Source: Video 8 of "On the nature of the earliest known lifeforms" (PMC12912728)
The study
The authors turned a Gram-positive bacterium, Exiguobacterium strain-Molly, isolated from freshwater springs within the Dead Sea, into wall-less protoplasts (called EM-P). They grow them in half-strength tryptic soy broth with 7% Dead Sea Salt at 30 °C, meant to imitate coastal marine conditions on early Earth, and compare their shapes with Archaean microfossils.

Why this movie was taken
It is one of a group of movies (5 to 9) following EM-P cells as part of describing their life cycle. EM-P cells can be much larger than the original bacterium and can contain hollow intracellular vesicles. It is a single greyscale panel that looks like phase contrast, with no fluorescent marker apparent. No comparison treatment is shown. The frame interval and total duration are not stated, and no clock is printed. A scale bar is drawn at lower right; the caption gives it as 5 mm, almost certainly a misprint for 5 µm, though this is not confirmed. The file has 395 frames, about 79 of them distinct.

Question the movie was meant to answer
What do the EM-P cells and the material around them look like, and what changes, if anything, over the recording?

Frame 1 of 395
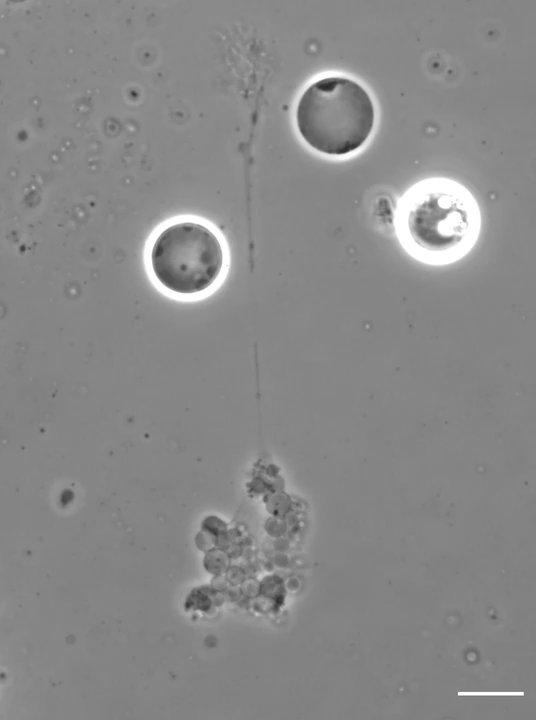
EM-P cells are bacteria stripped of their wall, so a fluid lipid membrane is all that separates cytoplasm from the salty medium. Without a rigid wall, their shape depends mainly on membrane tension, osmotic balance and surrounding salts; in other wall-less bacteria, excess membrane can fold inward into vesicles or bud outward (PMC5123018). The movie asks what these cells and their remains look like and whether they change.

Three large cells are rounded up, as expected of a membrane under tension, each about 1.2 times the scale bar wide. Their absolute size is uncertain, because companion movies draw the bar differently over the same cells. Two hold dark patches mostly near the edge of a paler interior, suggesting cytoplasm pushed aside by a large hollow vesicle. The third contains very bright bodies whose nature phase contrast cannot settle.

Below them, smaller spheres adhere in a cluster, some pale and apparently hollow, others dark and granular. A thin, beaded strand runs from the cluster toward a frayed meshwork beyond the large cells, fading partway. Companion movies 5 to 7 show the same field: a large vesicle-filled cell breaks down, its shell retreats and leaves branching fibres behind, and the strand is drawn out between them. The spheres are therefore its released internal vesicles. In Listeria L-forms such vesicles survive collapse of the mother cell and some become active (PMC3368840); here one frame cannot show which are alive.

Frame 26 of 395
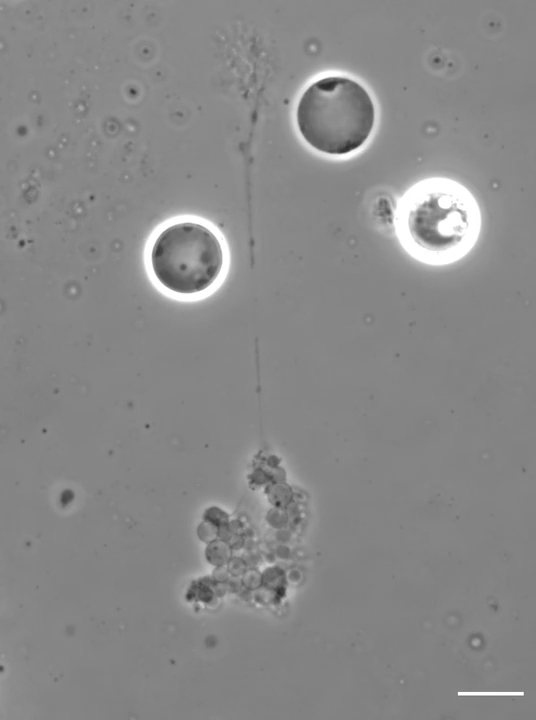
The sphere cluster moves as one body toward the large cells and the frayed meshwork, by about an eighth of the scale bar, gradually across the interval. Its spheres keep their neighbours and roughly their sizes, so they are held together, and none visibly buds, fuses or bursts. Inside, though, small bodies move: in a sphere on the outer side of the cluster a faint dark granule shifts from near the middle toward the strand side, and in a sphere nearer the strand a small speck wanders while a larger dark granule stays at the edge. Both interiors are therefore probably fluid, at least in part. The large cells stay put, probably resting on or stuck to the glass.

The strand stays straight as its span shortens by about 3%. Its beads near the cluster advance most, those farther along less, and the part near the meshwork barely moves. This suggests shortening along its whole length, rather than reeling in at one end, as in a stretched elastic filament or a membrane tether under tension.

The strand may not be pulling the cluster, though: many loose particles nearby drift the same way, so a slow flow could be pushing it while the strand takes up the slack. Neither explanation requires living activity.

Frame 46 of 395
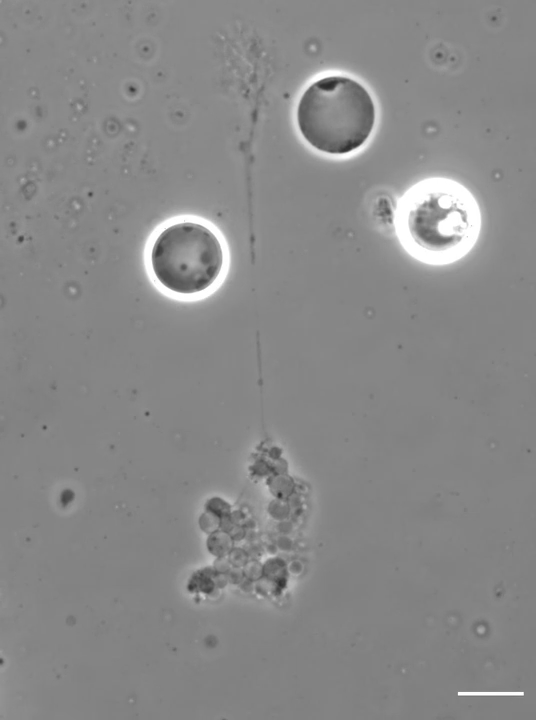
A slow flow of the medium now looks like the better explanation for the cluster's advance. The whole cluster shifts toward the large cells by roughly an eighth to a seventh of the scale bar, but several loose particles beside and behind it travel the same way just as far or farther. A strand towing the cluster through still fluid should not make unattached particles outrun it. Other particles and two of the large cells stay put, so this is not stage drift; they are probably stuck to the glass. The large cell beside the meshwork creeps by just under 1% of the scale bar the same way, as a loosely held cell in that flow might.

The strand loses another 2–3% of its length, with its beads still advancing less the nearer they lie to the meshwork, and it does not buckle. It therefore seems to be recoiling elastically as the flow unloads it, rather than going slack as I suggested earlier, and may still add some pull. The cluster's spheres keep their sizes and neighbours, so the membranes remain adherent and intact, with no visible growth, budding or lysis. In the outer sphere the faint granule drifts nearer the membrane, again as in a fluid interior.

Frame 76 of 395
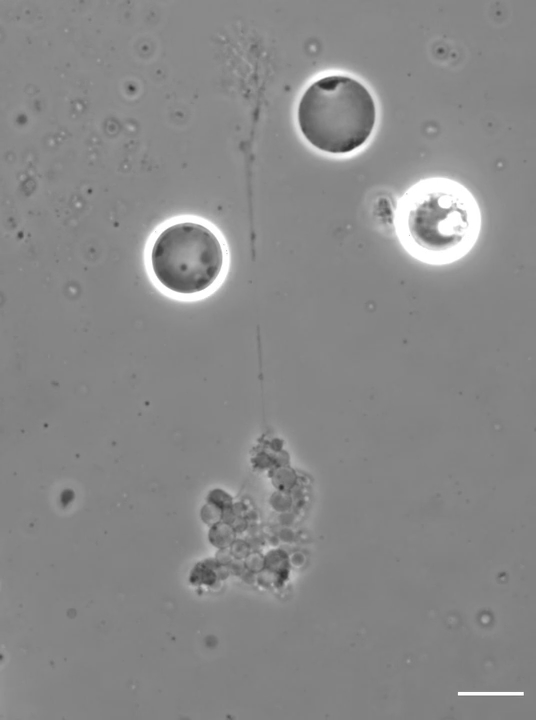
The sphere cluster keeps drifting slowly toward the large cells, again by about an eighth of the scale bar. This interval is longer, so the pace has dropped by roughly a third. One loose particle beside the cluster travels about a third farther, but unattached particles on either side advance on average about as far as the cluster, while stuck particles hold still. That is what a body carried by the medium should do, so it supports flow as the driver.

The strand shortens by roughly another 2–3%, stays straight, and again moves most near the cluster. It is probably still under some tension, so its membrane or polymer continues to recoil.

The spheres keep their sizes and contacts, showing firm adhesion without visible budding or bursting. In the outer sphere, the wandering granule darkens and comes to lie against the membrane, probably having drifted there and into focus. In the large cells, by contrast, the dark bodies keep their positions, so they are probably held against the membrane or in viscous cytoplasm rather than floating freely in a vesicle. None of this distinguishes living cells from dead ones.

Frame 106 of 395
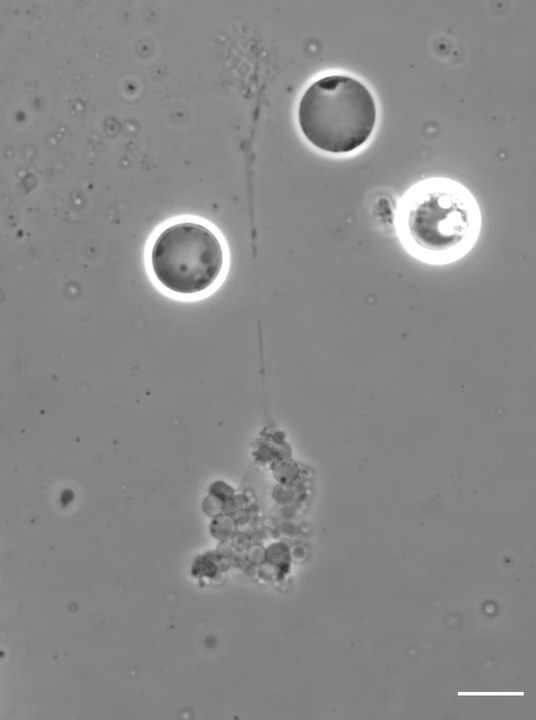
The sphere cluster is still carried toward the large cells, moving about an eighth of the scale bar over the same number of frames as last time, so it has slowed little if at all. A few nearby loose particles go clearly farther, but on average those on either side advance about as far as the cluster. Particles on the side of the large cell with bright bodies now slant outward, while those on the other side go nearly straight ahead, so the flow probably spreads or turns slightly as it advances.

The strand shortens by about another 2% and stays straight. Its beads move in rough proportion to their distance from the meshwork, which fits recoil along the whole strand rather than one end being drawn in.

The spheres advance together without visible fusion, budding or bursting. In the sphere nearer the strand, the large dark granule keeps its place against the edge while a small faint speck moves beyond it, so the granule is probably attached to the membrane of a sphere whose contents are fluid. In the outer sphere the dark granule slides along the membrane. Two of the large cells remain unchanged and the one beside the meshwork creeps by about 1% of the scale bar with the flow. Nothing here requires active metabolism.

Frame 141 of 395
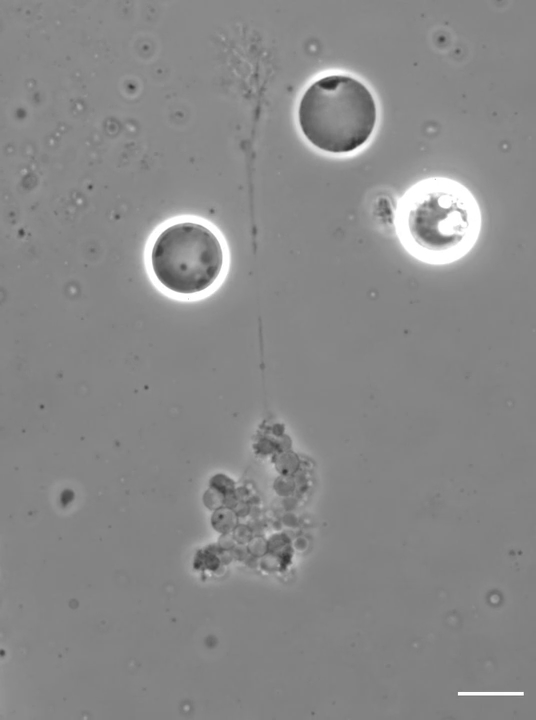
The clearest event is inside the outer sphere of the cluster: a dark granule that began near the membrane slides along it, meets a second dark spot that stays fixed at the edge, and ends nearer the middle, while the sphere stays round and keeps its size. That granule is therefore not firmly fixed, and the sphere probably has a fluid interior in which Brownian motion can carry it. In the sphere nearer the strand, the large granule stays at the edge, but a fainter speck there shifts before fading. The difference therefore seems to lie between granules, some held at the membrane and some free, rather than between stiff and fluid spheres, and granule motion is not evidence of life.

The cluster advances by about a ninth of the scale bar over a longer interval, so it has probably slowed. Loose particles on either side still move the same way but on average somewhat less far, though single ones go farther. Flow remains likely, but the argument that particles outrun the cluster is weaker, leaving more room for pull from the strand, which shortens by another 2–3% and stays straight. No sphere visibly buds, fuses or bursts.

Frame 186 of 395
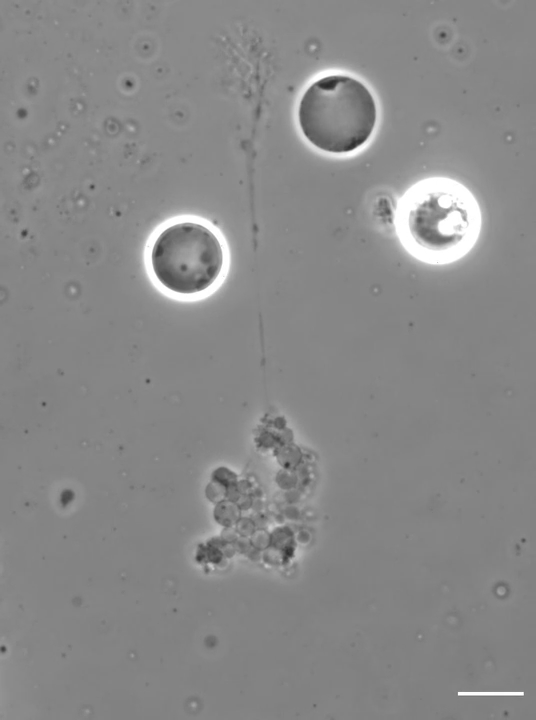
Flow and strand tension could both be moving the cluster, and neither stands out. The cluster moves toward the meshwork by about a tenth of the scale bar, over a longer interval than last time, so it is still slowing. Unattached particles on both sides still drift the same way and on average go about three quarters as far, with some lagging and others going farther. The medium is therefore still flowing forward and losing speed along with the cluster. On the side of the large cell with bright bodies the particles also move sideways, about half as far as they advance, and the cluster shifts sideways too, so the flow is turning and takes the cluster partly with it. A small pull from the strand, or faster fluid at the cluster's height, could make up the difference. The strand shortens by about 2% and stays straight, consistent with residual tension in membrane or polymer.

In the sphere with the mobile granule, the granule fades as it moves toward the strand side, remaining off-centre. It has probably drifted partly out of focus in fluid contents, since the sphere's outline stays sharp and round. The other sphere's large granule stays at its edge. No sphere visibly buds, fuses or bursts.

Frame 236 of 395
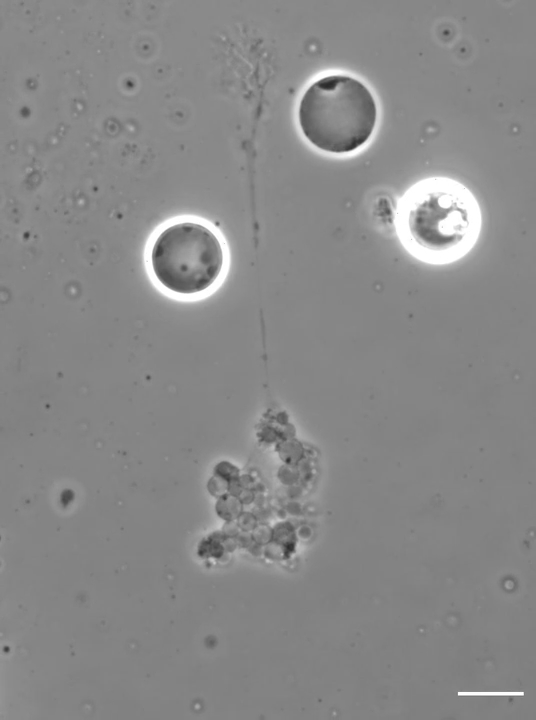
The clearest internal change is in the cluster sphere with the mobile granule: the granule darkens again and moves from off-centre to the membrane on the side nearest the strand, where it remains. It had therefore not dissolved or leaked out. Its return supports the idea that it wandered out of focus through fluid contents by Brownian motion, and it may now be resting against the membrane. In the sphere nearer the strand, the large granule still holds its place at the edge.

The cluster advances by about 7–8% of the scale bar in a slightly longer interval, so it continues to slow. The strand shortens by a little under 2% and stays straight. Individual particles scatter, but on average those on either side of the cluster advance almost as far as it does, with a strong sideways component on the side of the large cell with bright bodies. Cluster and medium are thus slowing together, which fits transport by a weakening flow with the strand shortening under residual tension; the movie cannot separate their shares. The spheres keep their neighbours, with no visible budding, fusion or bursting, and the large cells are essentially unchanged.

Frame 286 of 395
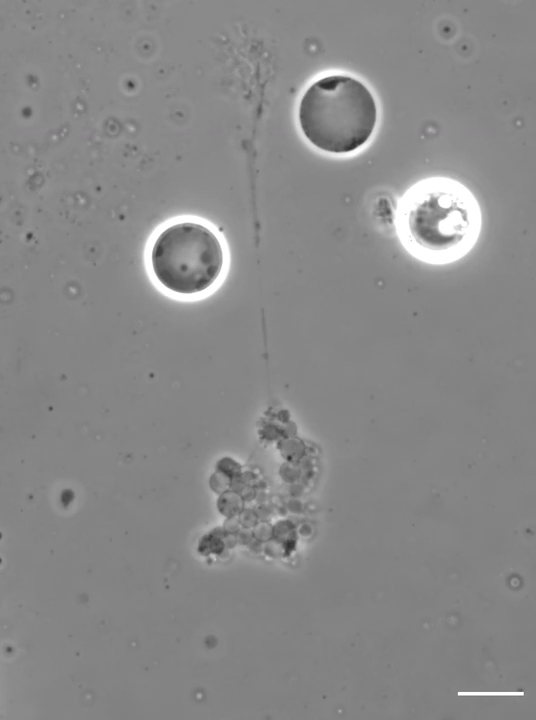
The cluster's advance has slowed to about 4% of the scale bar at its strand end, while the lobe holding the mobile-granule sphere advances about one and a half times as far. Most of that difference comes from the cluster turning by a little under one degree, with only a slight closing of the lobe toward the spheres near the strand. The spheres keep their contacts, so the junctions between them probably yield a little without breaking, as adhesive membranes or a soft matrix would.

The strand shortens by about 1% or less and stays straight. Loose particles beside the cluster still advance on average about as far as it does, and on the side of the large cell with bright bodies they move sideways just as much. The medium is therefore slowing with the cluster, and uneven flow probably turns it.

In the mobile-granule sphere, the dark material leaves the membrane and ends fainter, farther inside and away from the strand. It was therefore only resting there, which supports fluid contents. In the sphere nearer the strand, the large granule remains at its edge while a small faint speck appears and drifts inward. No sphere visibly buds, fuses or bursts, and the large cells are unchanged.

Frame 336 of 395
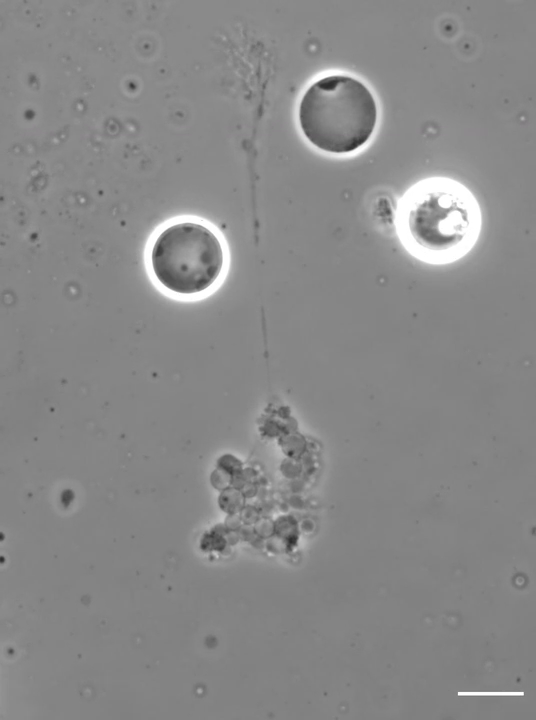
The tether has not finished recoiling: the cluster advances toward the meshwork by about 5–7% of the scale bar, so it has not stalled. This time the side of the cluster in line with the strand moves farther than the lobe, and the cluster swings back by nearly as much as it had turned before. Its spheres therefore stay joined while the whole body rocks slightly.

The strand shortens by about 1% and stays straight. Loose particles give a mixed answer about the driver: on one side they advance less than half as far as the cluster, which favours residual strand tension, while on the side of the large cell with bright bodies they advance nearly as far and also move strongly sideways, which favours flow. The cluster also shifts slightly sideways, most at its far end, as a body tethered at one end would in that flow.

In the mobile-granule sphere, the dark material becomes sharper and stays off-centre, probably because it drifted back into focus through fluid contents. The neighbouring sphere's large granule keeps its edge position. No membrane visibly buds, fuses or bursts, and the large cells are unchanged.

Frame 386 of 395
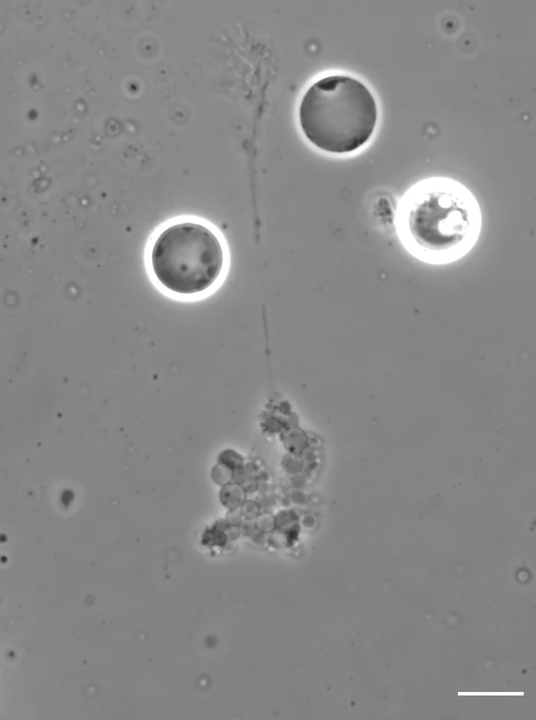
The tether between the sphere cluster and the frayed meshwork is still shortening slowly. Over the same number of frames as last time, the cluster advances about 7–8% of the scale bar, slightly more than before, so motion has not died away. The strand stays straight and loses a little under 2% of its length, consistent with an elastic membrane or polymer creeping against drag.

Individual particles scatter, one beside the strand slipping slightly backward and another moving sideways and back. On average, though, those on the side of the large cell with bright bodies advance nearly as far as the cluster, and those on the other side about half as far. Flow therefore still accounts for much of the motion, and the strand may supply the rest.

The spheres near the strand and the lobe advance about equally and keep their contacts. The mobile granule moves toward the strand side, fades, then returns to its off-centre place on the outer side. In the neighbouring sphere the large granule stays at the edge, while a small faint speck appears and wanders, showing that this sphere too probably has fluid contents. No budding, fusion or bursting is visible, and the large cells are unchanged, so the recording so far shows passive mechanics rather than reproduction, without revealing which cells are alive.

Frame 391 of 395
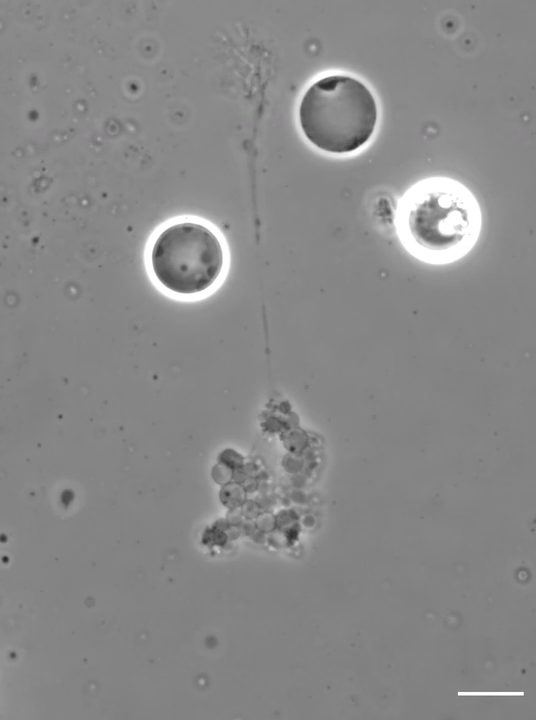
Over this very short interval, the sphere cluster and its tether barely change. Any advance is too small to separate from frame-to-frame jitter, so it neither supports nor weakens slow elastic recoil. The spheres keep their sizes and contacts, the large cells are unchanged, and no membrane visibly buds, fuses or bursts.

In the mobile-granule sphere, the granule becomes darker and more compact without shifting noticeably within the sphere, while the outline stays round. It probably moved slightly in depth into sharper focus, as Brownian motion through fluid contents would allow. The neighbouring granule keeps its edge position.

Beyond the cluster, two small particles below its dark lower lobe move apart by a little under a tenth of the scale bar, while other particles shift slightly in different directions or stay put. Over so short a time, thermal jitter probably outweighs steady flow. Individual particle displacements are therefore weak evidence of flow, and neither they nor the granule reveal which cells are alive.

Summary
EM-P cells lack a wall, so membrane tension and osmotic balance keep them round. Of three large cells, two stay in place and one creeps by about 5% of the scale bar, mostly before frame 141. Two probably contain a large vesicle that leaves dark cytoplasm near the edge; the third holds unidentified bright bodies. A cluster of adhering spheres, some pale and others granular, is joined by a beaded strand to a frayed meshwork. Companion movies 5 to 7 show the same cells and spheres, so these are the remains of one ruptured cell and its released internal vesicles.

From frame 1 to 391 the cluster advances toward the meshwork by about one scale bar, fastest before about frame 46 and slowly after about frame 186. It compacts by a few percent. The strand shortens by about a fifth and stays straight. Loose particles drift the same way throughout and slow together with the cluster, and the creeping large cell does too. A decaying flow therefore explains much of the advance, while the strand recoils under tension and may add pull. Granules wander inside at least two spheres from frame 1 onward, so both probably have fluid contents. No budding, fusion or bursting is visible. Real time is unknown.

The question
The movie answers this partly. Frame 1 shows the appearance clearly: large rounded cells, adhering spheres, a strand and a meshwork. Frames 1, 76, 186, 286 and 391 show the main change: the cluster approaches the meshwork while its strand shortens and its spheres largely keep their sizes and neighbours. Frames 1, 76, 141, 236, 286 and 391 show the granule wandering inside one sphere.

This movie does not show how these structures formed, but its companions do. In movies 5 and 6 the parent cell breaks down and its shell retreats, leaving branching fibres. In movie 7 the remnant moves away and draws out the strand, which is about 2.5 times longer by the start of this movie. The captions of movies 6, 7 and 9 call the spheres intracellular vacuoles containing daughter cells and the strings membrane debris. This movie does not show which are alive, and it captures no reproductive step. Listeria L-forms release living vesicles when the mother cell collapses (PMC3368840), but that is another organism. The large cells measure 1.2 scale bars here and about 1.8 in movies 6 and 7, so sizes in micrometres and speeds cannot be given.

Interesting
1. The strand shortens along its whole length, but unevenly. Between frames 1 and 391 the part near the meshwork loses about 20%, the long middle part about 14%, and the thin part next to the cluster about 28%. This suggests a strand of varying thickness or stiffness, probably stretched membrane, since it was drawn out of the ruptured shell; DNA could also be present. I am fairly sure of the pattern, unsure of the material. Membrane and DNA dyes, DNase and laser cutting would test it, and cutting would also separate strand pull from flow.

2. The faint stretch of strand travels and shortens with its neighbours. It is therefore probably a thinned or differently composed segment, or one lying at another depth, rather than a fixed imaging gap. The shorter strand at the end of movie 7 has no such gap, which favours thinning by stretching. My confidence is moderate. A focus series or electron microscopy would tell.

3. Two neighbouring spheres each hold one dark granule fixed at the membrane and another that wanders. Their contents are therefore probably fluid, with some bodies anchored. The wandering speck in the sphere nearer the strand is faint and visible only at times, for example in frames 1 to 41, 266 to 276 and 361 to 391. I am confident of the motion, not of what the granules are. Granule tracking with viability, DNA and membrane dyes could show whether they are daughter cells or debris.

